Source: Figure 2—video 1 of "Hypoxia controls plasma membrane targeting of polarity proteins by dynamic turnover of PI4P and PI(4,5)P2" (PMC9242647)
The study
The authors image Drosophila ovaries live, outside the body, in a small gas chamber flushed with 0.5% O2/99.5% N2 (hypoxia) and then with normal air (reoxygenation). They use fluorescent lipid sensors to follow the phosphoinositides PI4P and PIP2 in follicle epithelial cells, and RNAi to test which lipid enzymes matter.

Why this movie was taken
It tests PI4KIIIα, a kinase that makes PI4P from PI. The epithelium is mosaic: PI4KIIIα-RNAi cells are marked by RFP (magenta), and unmarked cells are wild type, so both experience the same gas changes. All cells express P4M::GFP (green), a sensor that binds PI4P, which is found at the plasma membrane and on internal compartments such as endosomes and Golgi. Left panel: RFP and GFP merged; right panel: GFP alone. Confocal imaging at 25 °C. The clock (h:min:s) runs from 00:00:00 to 01:18:50 in the usable frames; the time of the gas switch is not given. No scale bar is visible.

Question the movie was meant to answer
Does the distribution of the PI4P sensor over time, through hypoxia and reoxygenation, differ between PI4KIIIα-RNAi and wild-type cells, and if so how?

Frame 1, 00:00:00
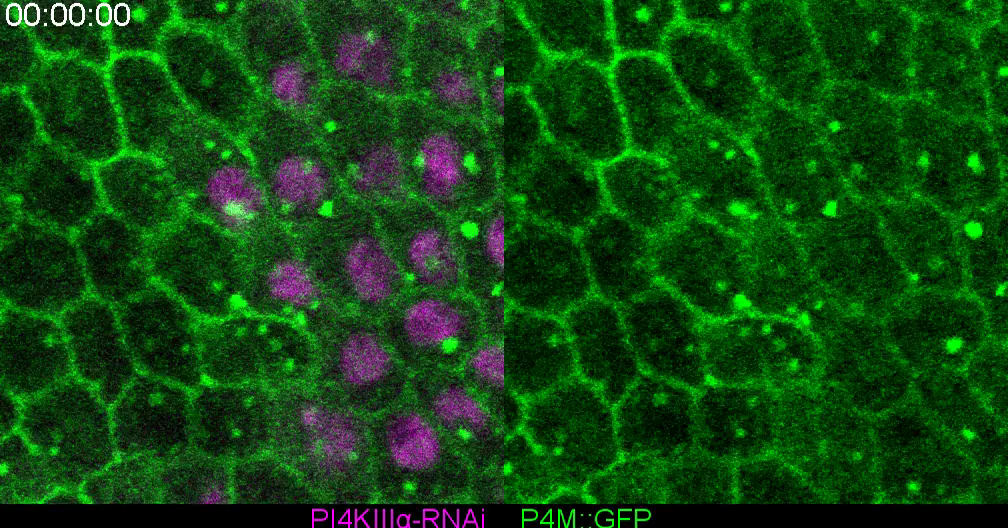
The follicle epithelium is a single layer of cells that encloses the germline, seen here in a plane cutting across its polygonal cells. These cells keep PI4P at the plasma membrane by continually phosphorylating PI. PI4P is the precursor of PIP2, and in other systems both lipids give the membrane's inner face negative charge that retains polybasic proteins. In other cells, PI4KIIIα supplies most plasma-membrane PI4P, while other PI4 kinases serve Golgi and endosomes. Each kinase reaction consumes ATP, so oxygen loss should test how well each pool is maintained, and reoxygenation how it is rebuilt.

The knockdown has already shifted the balance. Wild-type cells concentrate P4M::GFP in sharp, continuous outlines around a darker interior. Most RNAi cells, identified by RFP-filled nuclei, have faint, broken outlines and a hazier cytoplasm, consistent with sensor released from a PI4P-poor membrane. They still hold bright P4M puncta, some large and beside nuclei, so internal PI4P persists, probably on endosomes or Golgi made by other kinases. Wild-type cells contain puncta too, so these are not unique to knockdown. Residual cortical signal could reflect incomplete RNAi or, at clone borders, the wild-type neighbour's membrane. The strong wild-type outlines suggest that hypoxia has not yet depleted their membrane PI4P, though the gas state is not indicated.

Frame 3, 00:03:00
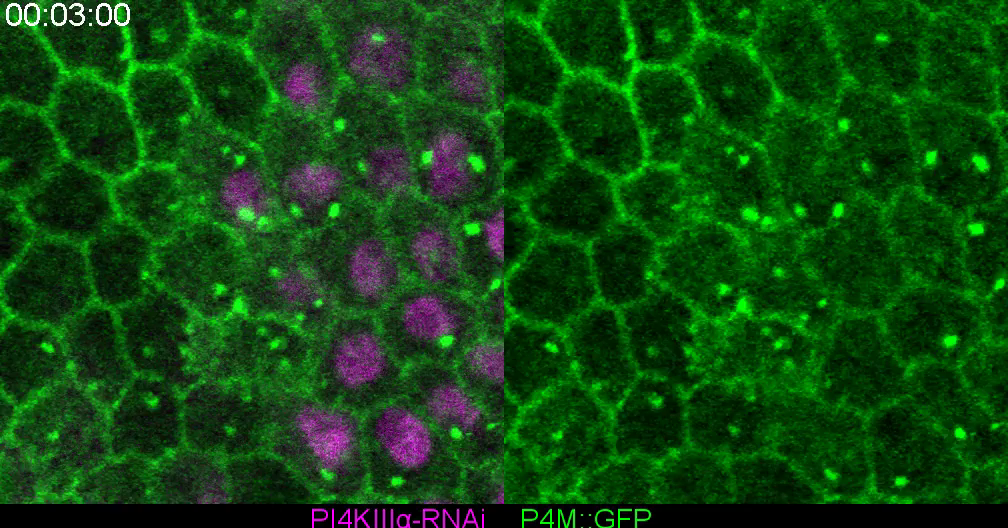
Wild-type cells are still holding their plasma-membrane PI4P: over these three minutes P4M::GFP stays concentrated in continuous outlines around dark interiors, so phosphorylation of PI is still keeping pace with PI4P consumption. If oxygen has already been lowered, their ATP has probably not yet fallen far enough to stall that supply. PI4KIIIα-RNAi cells also stay as they were, with weak cortical sensor, hazy cytoplasm and bright puncta beside many nuclei. The puncta show slight rearrangement, as expected for mobile endosomes, but no clear gain or loss of internal PI4P.

One unmarked cell at the clone border has lost its crisp outline and now shows diffuse sensor with a ragged edge. The optical plane probably now grazes its surface, since some nearby RNAi nuclei have also dimmed or brightened with the tissue's drift. This isolated change is therefore weak evidence for PI4P depletion.

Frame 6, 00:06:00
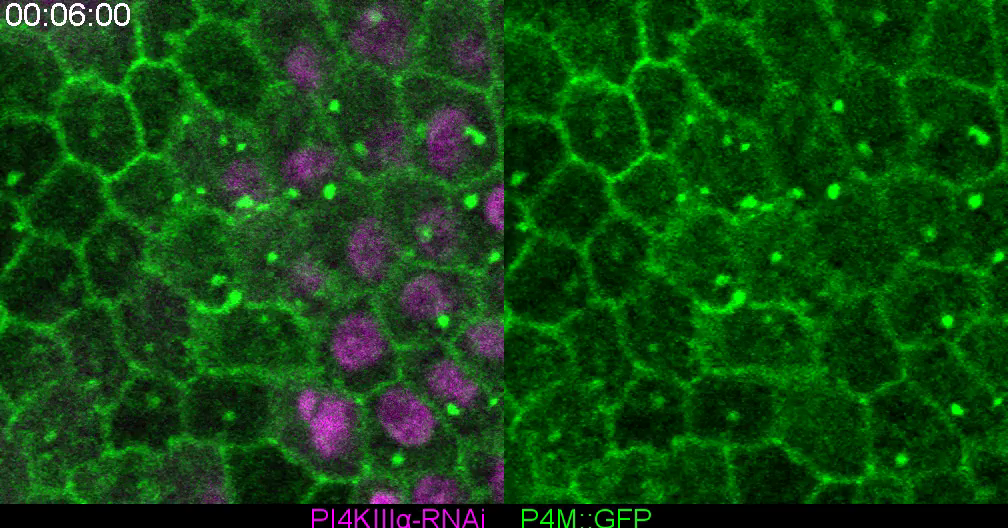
PI4KIIIα-RNAi cells are showing what may be a first sign of energy stress: RFP, until now held in nuclei, has begun to appear in the cytoplasm, most clearly in the cells along the clone border, which now show faintly out to their edges. Most nuclei are still filled, so retention is only starting to slip, and the tissue has shifted between frames, so a change of focus could add to it.

Wild-type cells still maintain their plasma-membrane PI4P, with P4M::GFP marking most borders around darker interiors. Some away from the clone have become hazier, but others keep strong borders, so this patchy change fits tissue drift better than a general fall in PI4P. The border cell that looked diffuse at three minutes again shows a distinct outline, which supports the earlier view that the optical plane had grazed its surface.

PI4KIIIα-RNAi cells remain poor in cortical PI4P, with border contrast about half that of wild type, yet their bright internal puncta persist. If ATP is falling, neither PI4P pool has clearly responded yet.

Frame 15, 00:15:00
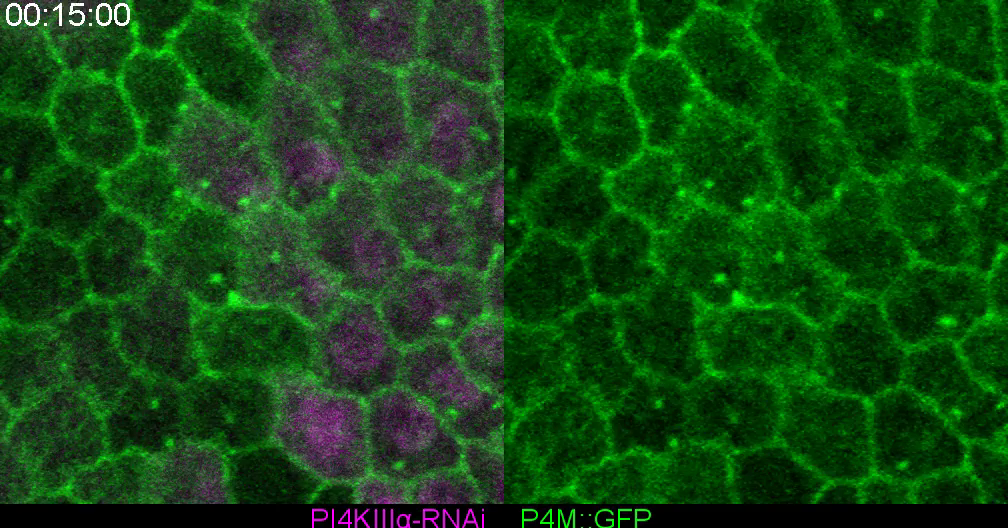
PI4P sensor is redistributing from internal compartments to the plasma membrane, most obviously in PI4KIIIα-RNAi cells. At nine minutes these cells still have bright puncta and weak borders; by twelve many puncta are fading while outlines emerge, and by fifteen much of the clone has continuous, though fuzzy, cortical P4M::GFP. Some puncta persist, including a bright cluster at the clone border. Wild-type cells also lose more than half of their visible puncta but retain their outlines, so the genotypes now look more alike.

Falling ATP could be stalling the kinases that maintain endosomal or Golgi PI4P, freeing sensor to bind membrane PI4P. The recovered cortex therefore need not mean new PI4P synthesis. In an all-wild-type epithelium from the same study, cortical P4M also rises as puncta vanish, before the PIP2 sensor declines there, so the shift is not peculiar to the knockdown and does not need PIP2 breakdown to start; delivery from internal membranes or slower cortical consumption remain alternatives.

RFP leaks steadily out of nearly every RNAi nucleus over the same minutes, the nuclear-to-cytoplasmic ratio falling from about 2.7 at six minutes to 1.3 at fifteen, probably because nuclear import is failing as energy falls. The tissue barely moves between nine and fifteen minutes, so a focal shift is a poor explanation for either change, though the gas state remains unmarked.

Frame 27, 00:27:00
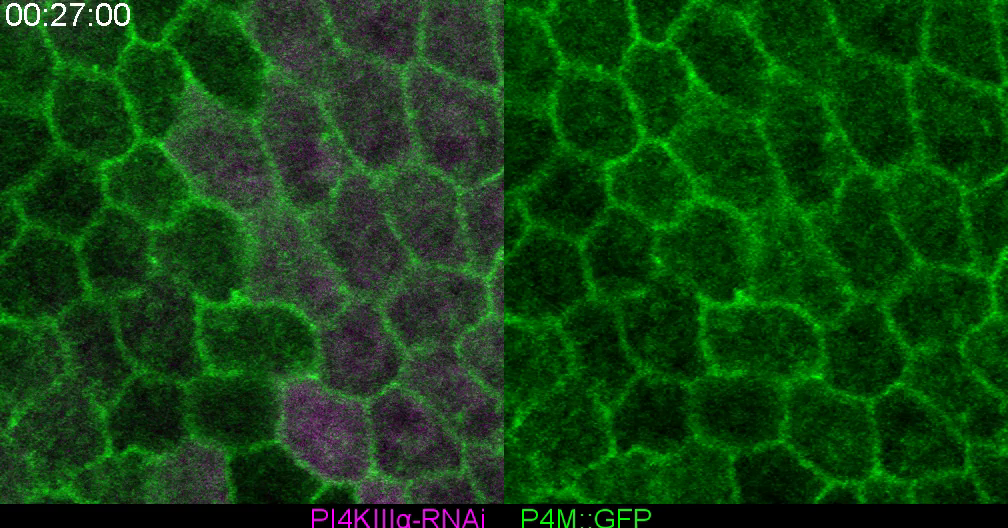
The cells have nearly emptied the internal compartments of PI4P sensor while keeping it at the plasma membrane. Puncta fade step by step in both genotypes: a few remain at 18 and 21 minutes, including one inside an unmarked cell beside the clone, and by 27 almost all have gone except a small bright spot at a clone-border junction. PI4KIIIα-RNAi cells meanwhile consolidate their cortical P4M::GFP into thin, continuous outlines, though some near the border stay hazy. This sustained, tissue-wide trend makes focal drift a poor main explanation.

If oxygen is low, endosomal and Golgi PI4P probably turns over faster than its ATP-starved kinases can replace it. The membrane pool would outlast it if conversion to PIP2 also slows, or if PIP2 is dephosphorylated back to PI4P; sensor freed from puncta would add to its labelling. RFP is now almost even between nucleus and cytoplasm, further suggesting failing nuclear import. Wild-type outlines persist, so their membrane PI4P is not yet exhausted.

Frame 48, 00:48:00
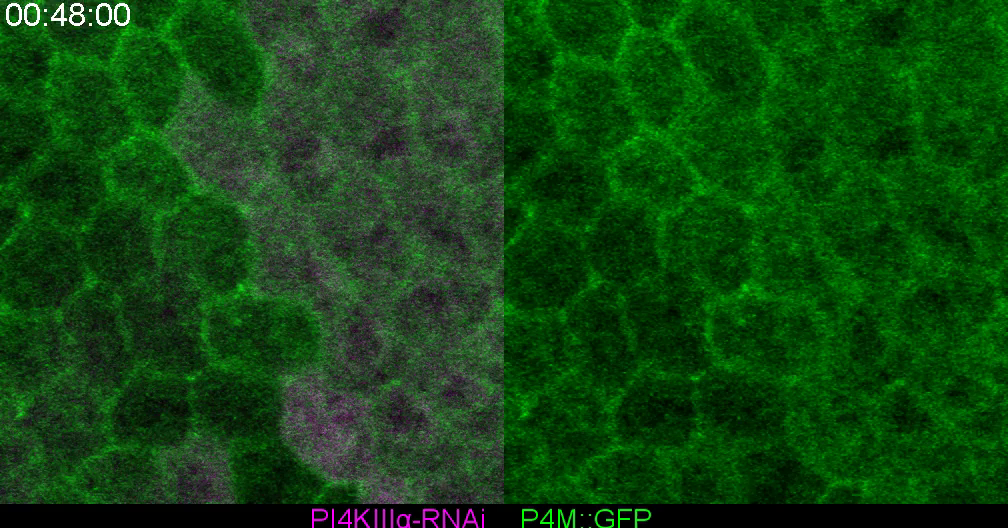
The cells are now losing plasma-membrane PI4P, and PI4KIIIα-RNAi cells lose it first. The clone's outlines stay continuous but have already begun to weaken by 30 to 33 minutes, while wild-type borders start to fall at about 33 to 36. Cortical contrast drops to half its peak near 39 minutes in the clone and near 45 minutes in wild type. Faint RNAi borders are still traceable at 45 minutes and mostly gone by 48, when most wild-type borders are dim but can still be followed. P4M::GFP then fills the clone as a nearly even haze around darker areas, probably nuclei. The sensor is dispersing into cytoplasm rather than returning to puncta, as expected when its lipid disappears.

If hypoxia continues, falling ATP has probably stalled PI4P synthesis while phosphatases and other consumption drain the remainder. The two genotypes had nearly equal cortical sensor at about 18 to 27 minutes, so a weaker starting signal does not readily explain the earlier loss; a lower rate of replacement with less PI4KIIIα fits better, although sensor brightness may not report the full size of the lipid pool. The stepwise decline, the genotype difference and the steady position of the tissue argue against focus. The earlier cortical gain in the clone was therefore temporary.

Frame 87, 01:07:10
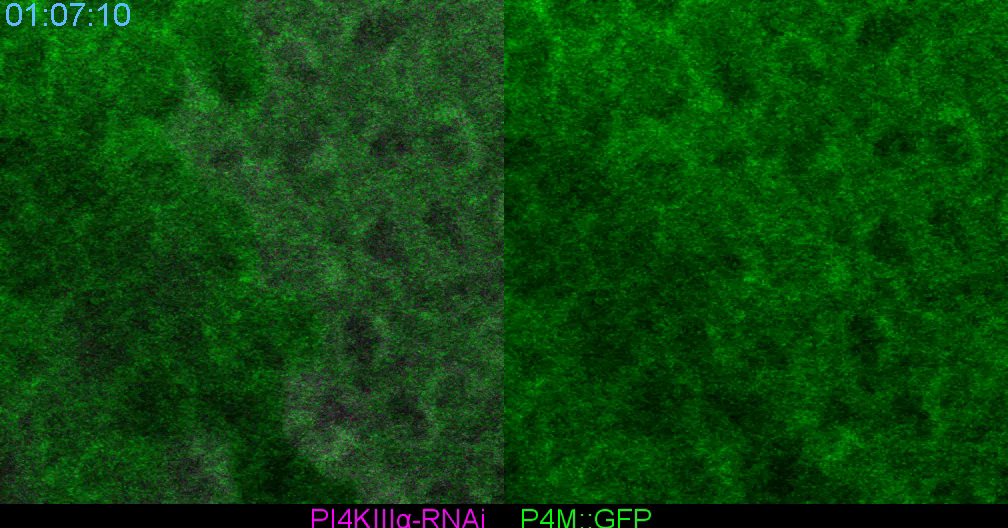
Wild-type cells have now lost their plasma-membrane PI4P as well. Their remaining outlines fade between 48 and 60 minutes, surviving longest in a few cells along the clone border, and by 66 minutes P4M::GFP is diffuse in both genotypes. Clone and neighbours are now nearly indistinguishable by sensor alone. PI4KIIIα knockdown therefore hastened membrane PI4P loss, but normal kinase levels only delayed it, as expected if falling ATP stalls the reaction whatever the amount of enzyme.

At 66 minutes the clock changes appearance and imaging goes from minutes to seconds per frame, probably marking the switch to air. Over the next 70 seconds neither genotype rebuilds a clear cortical outline. Sensor looks slightly brighter around some dark RNAi nuclei, but RFP, which does not report PI4P, forms the same perinuclear rims, and both were there by 66 minutes. These rims therefore probably reflect where soluble protein lies around the nucleus rather than PI4P returning to internal membranes. Oxygen may still be reaching the tissue, or ATP may need to recover before the kinases can restart.

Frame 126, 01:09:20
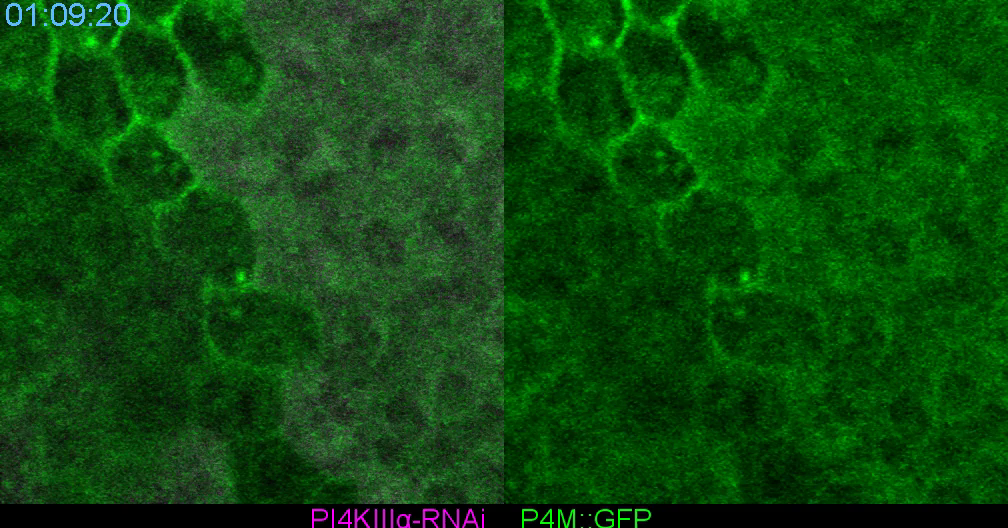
Wild-type cells are rebuilding plasma-membrane PI4P, which supports the inference that air has returned and ATP is recovering. A few cells at one end of the clone border regain short stretches of cortical P4M::GFP by 01:07:30, then strengthen them into outlines over the next minute. More cells along the border follow in turn, and the interiors of the recovered cells darken as sensor moves from cytoplasm to membrane. Small puncta appear only afterwards, in one recovered cell by about 01:08:40, so these cells restore cortical PI4P before internal PI4P.

PI4KIIIα-RNAi cells remain diffuse even beside recovering neighbours. That is what a shortage of the enzyme for membrane PI4P would produce, but RFP is still spread almost evenly between their nuclei and cytoplasm, so a slower return of energy in the clone cannot yet be excluded.

Wild-type cells farther from the clone also lag. Recovery is therefore staggered, perhaps because ATP returns at different times or local oxygen differs.

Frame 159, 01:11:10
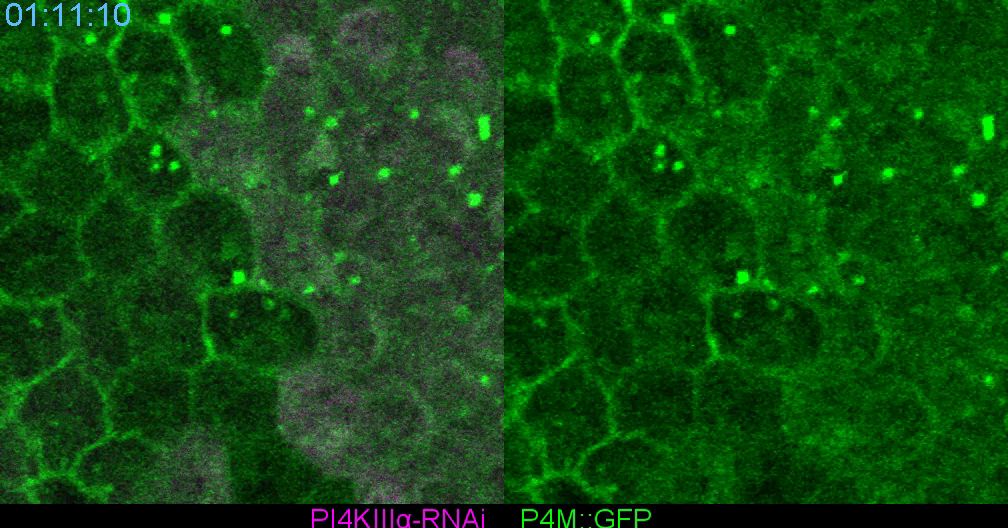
PI4KIIIα-RNAi cells are now rebuilding internal PI4P but not plasma-membrane PI4P. Their cytoplasm is still diffuse at 01:09:50. From about 01:10:10 discrete P4M::GFP puncta appear and brighten almost in place, scattered through the clone by 01:11:10 without continuous outlines. The kinases serving endosomes or Golgi have therefore probably restarted, so ATP is returning in the clone too. At 01:09:20 its lag could still have been an energy shortage; now missing PI4KIIIα is the better explanation for its bare cortex. RFP also begins to concentrate in rounded, probably nuclear areas in a few RNAi cells, hinting that nuclear import is resuming.

Wild-type cells farther from the clone regain cortical outlines between 01:10:30 and 01:11:10, so their lag was a delay rather than a failure. In the earliest cells to recover, puncta brighten while cortical sensor softens slightly. Internal PI4P may be competing for sensor, or membrane PI4P may be converting to PIP2, though focus could contribute.

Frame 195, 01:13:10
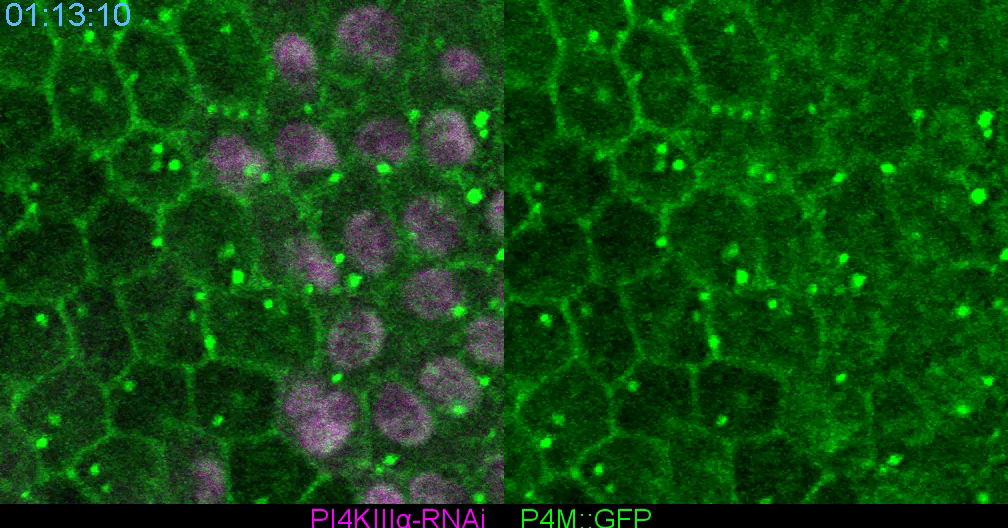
PI4KIIIα-RNAi cells are resuming nuclear import, which strongly suggests that their energy supply has recovered. RFP continues to refill the first few nuclei, and refilling then sweeps through the clone: the next row of nuclei brightens at about 01:11:40, those beyond it from about 01:11:50, and the last from about 01:12:30, until nearly every nucleus is filled by 01:13:10 and cytoplasmic RFP clears. Import depends on a Ran-GTP gradient, which in other cells collapses under stresses such as oxidative stress or heat shock (PMC9857240), so this sequence probably tracks the staggered return of ATP. It runs from the same end of the tissue where wild-type cells first regained their outlines. A focal change alone would not move RFP from cytoplasm to nucleus.

Despite this, the clone's plasma membrane remains poor in PI4P. Its P4M::GFP puncta persist or brighten, but faint, partial outlines emerge between RNAi cells only from about 01:12:20 to 01:12:40, with less than half the contrast of wild-type borders. The cortical defect is therefore a late, weak recovery rather than a complete block, perhaps through residual PI4KIIIα or supply from other kinases.

Wild-type cells now have nearly complete outlines, and puncta have appeared or brightened in most, so both their PI4P pools are returning. Outlines in the earliest to recover are somewhat softer, still consistent with sensor being shared between pools.

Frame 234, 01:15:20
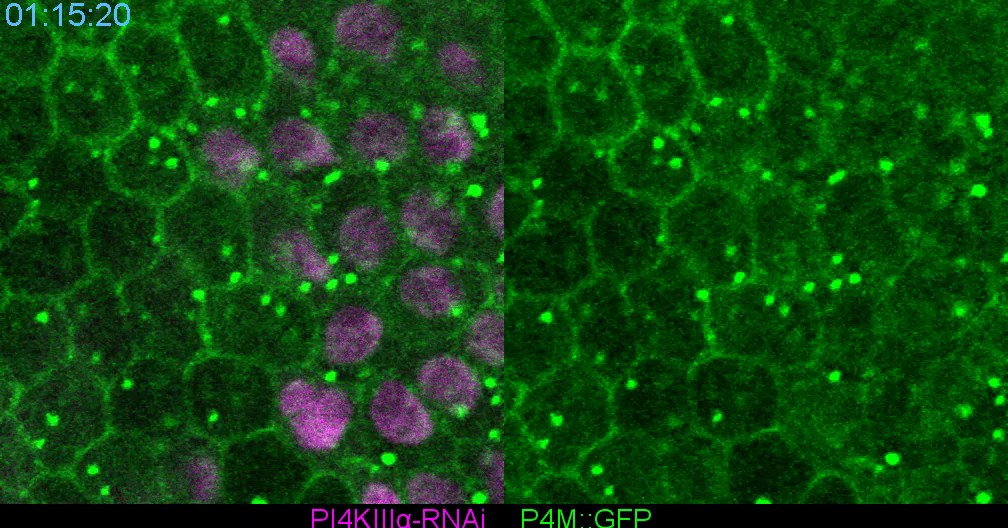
PI4KIIIα-RNAi cells have settled into a state of refilled internal PI4P with a PI4P-poor plasma membrane, much like the one they started in. Their P4M::GFP puncta keep their places and a few dim ones brighten gradually, including one in a cluster near the clone border. Kinases serving endosomes or Golgi are therefore probably still adding PI4P. Nuclear RFP stays well concentrated, so the energy supply appears sustained.

The clone's borders stay weak but are now a lasting feature: single frames make them seem to come and go, whereas over half a minute or more the same lines persist between RNAi cells. Their contrast holds at roughly 40 to 50% of wild type, close to the proportion at the start of the recording, and does not clearly rise. RNAi cells thus appear to have regained their own reduced steady state rather than failed to recover, and restored ATP and internal PI4P do not lift the cortex beyond what reduced PI4KIIIα can support.

Wild-type cells keep their cortical PI4P alongside bright puncta. One beside the clone gains a fuller outline, while some farther away soften, perhaps through conversion to PIP2, sensor sharing or focus.

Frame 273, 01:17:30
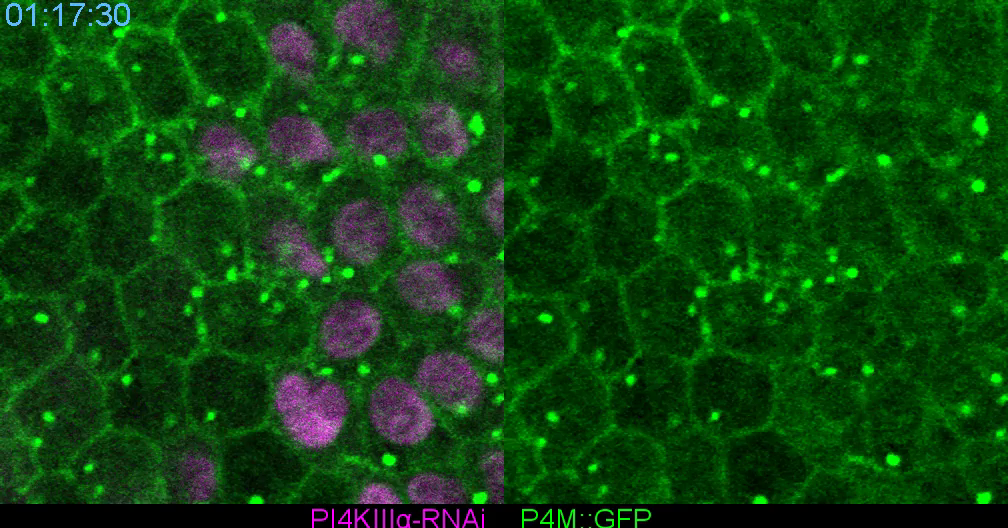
Both genotypes are holding the PI4P distribution they reached after recovery, with small further gains. In the PI4KIIIα-RNAi clone, a pair of P4M::GFP puncta becomes prominent near one end from about 01:16:20 and persists, as does another punctum near the wild-type border. Endosomal or Golgi PI4P is therefore probably still building up, although compartments moving into the focal plane could look the same. RFP stays nuclear, consistent with sustained energy.

The clone's cortex still does not catch up: RNAi borders are traceable between many cells when neighbouring frames are compared, but they keep less than half the contrast of wild-type borders. A wild-type cell beside the clone does strengthen its border with an RNAi neighbour by 01:16:40 to 01:17:10, before it softens slightly. That PI4P could lie entirely in the wild-type membrane, so it is not evidence of rescue next door. Other wild-type outlines persist alongside puncta, some a little clearer and others fuzzier, suggesting near-steady PI4P turnover plus slight focal drift.

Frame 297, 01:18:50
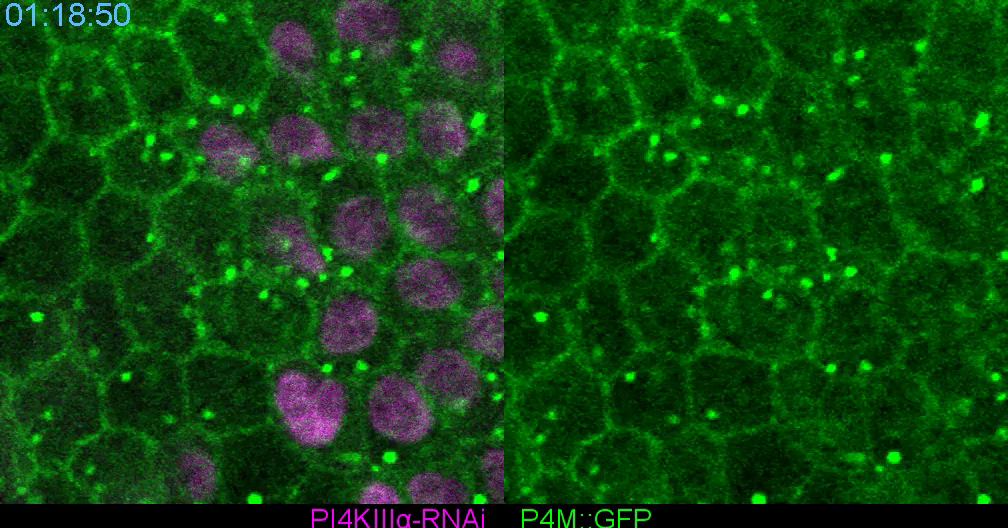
PI4KIIIα-RNAi cells hold a modest amount of plasma-membrane PI4P at the end of the recording, at about half the border contrast of wild type. Weak outlines can now be followed around several cells of the clone; one border extends from a bright punctum from about 01:18:10 and by 01:18:50 meets others at a junction. The small rise over the last two minutes lies within the scatter of the measurement, so slow further recovery is possible but not shown. Residual PI4KIIIα or PI4P delivered from internal membranes could maintain this pool, and a small focal shift could also sharpen it.

The clone's larger P4M::GFP puncta hold their places and RFP stays nuclear, so internal PI4P and energy supply appear stable. Wild-type cells retain cortical outlines, but several become fuzzier while others clear, which fits focal drift around a near-steady state. Overall, wild-type cells lost membrane PI4P later and rebuilt it first, before their puncta, whereas knockdown cells lost it earlier, refilled internal pools first, and regained only a weak cortex some minutes later. PI4KIIIα thus appears necessary for rapid and full membrane PI4P recovery.

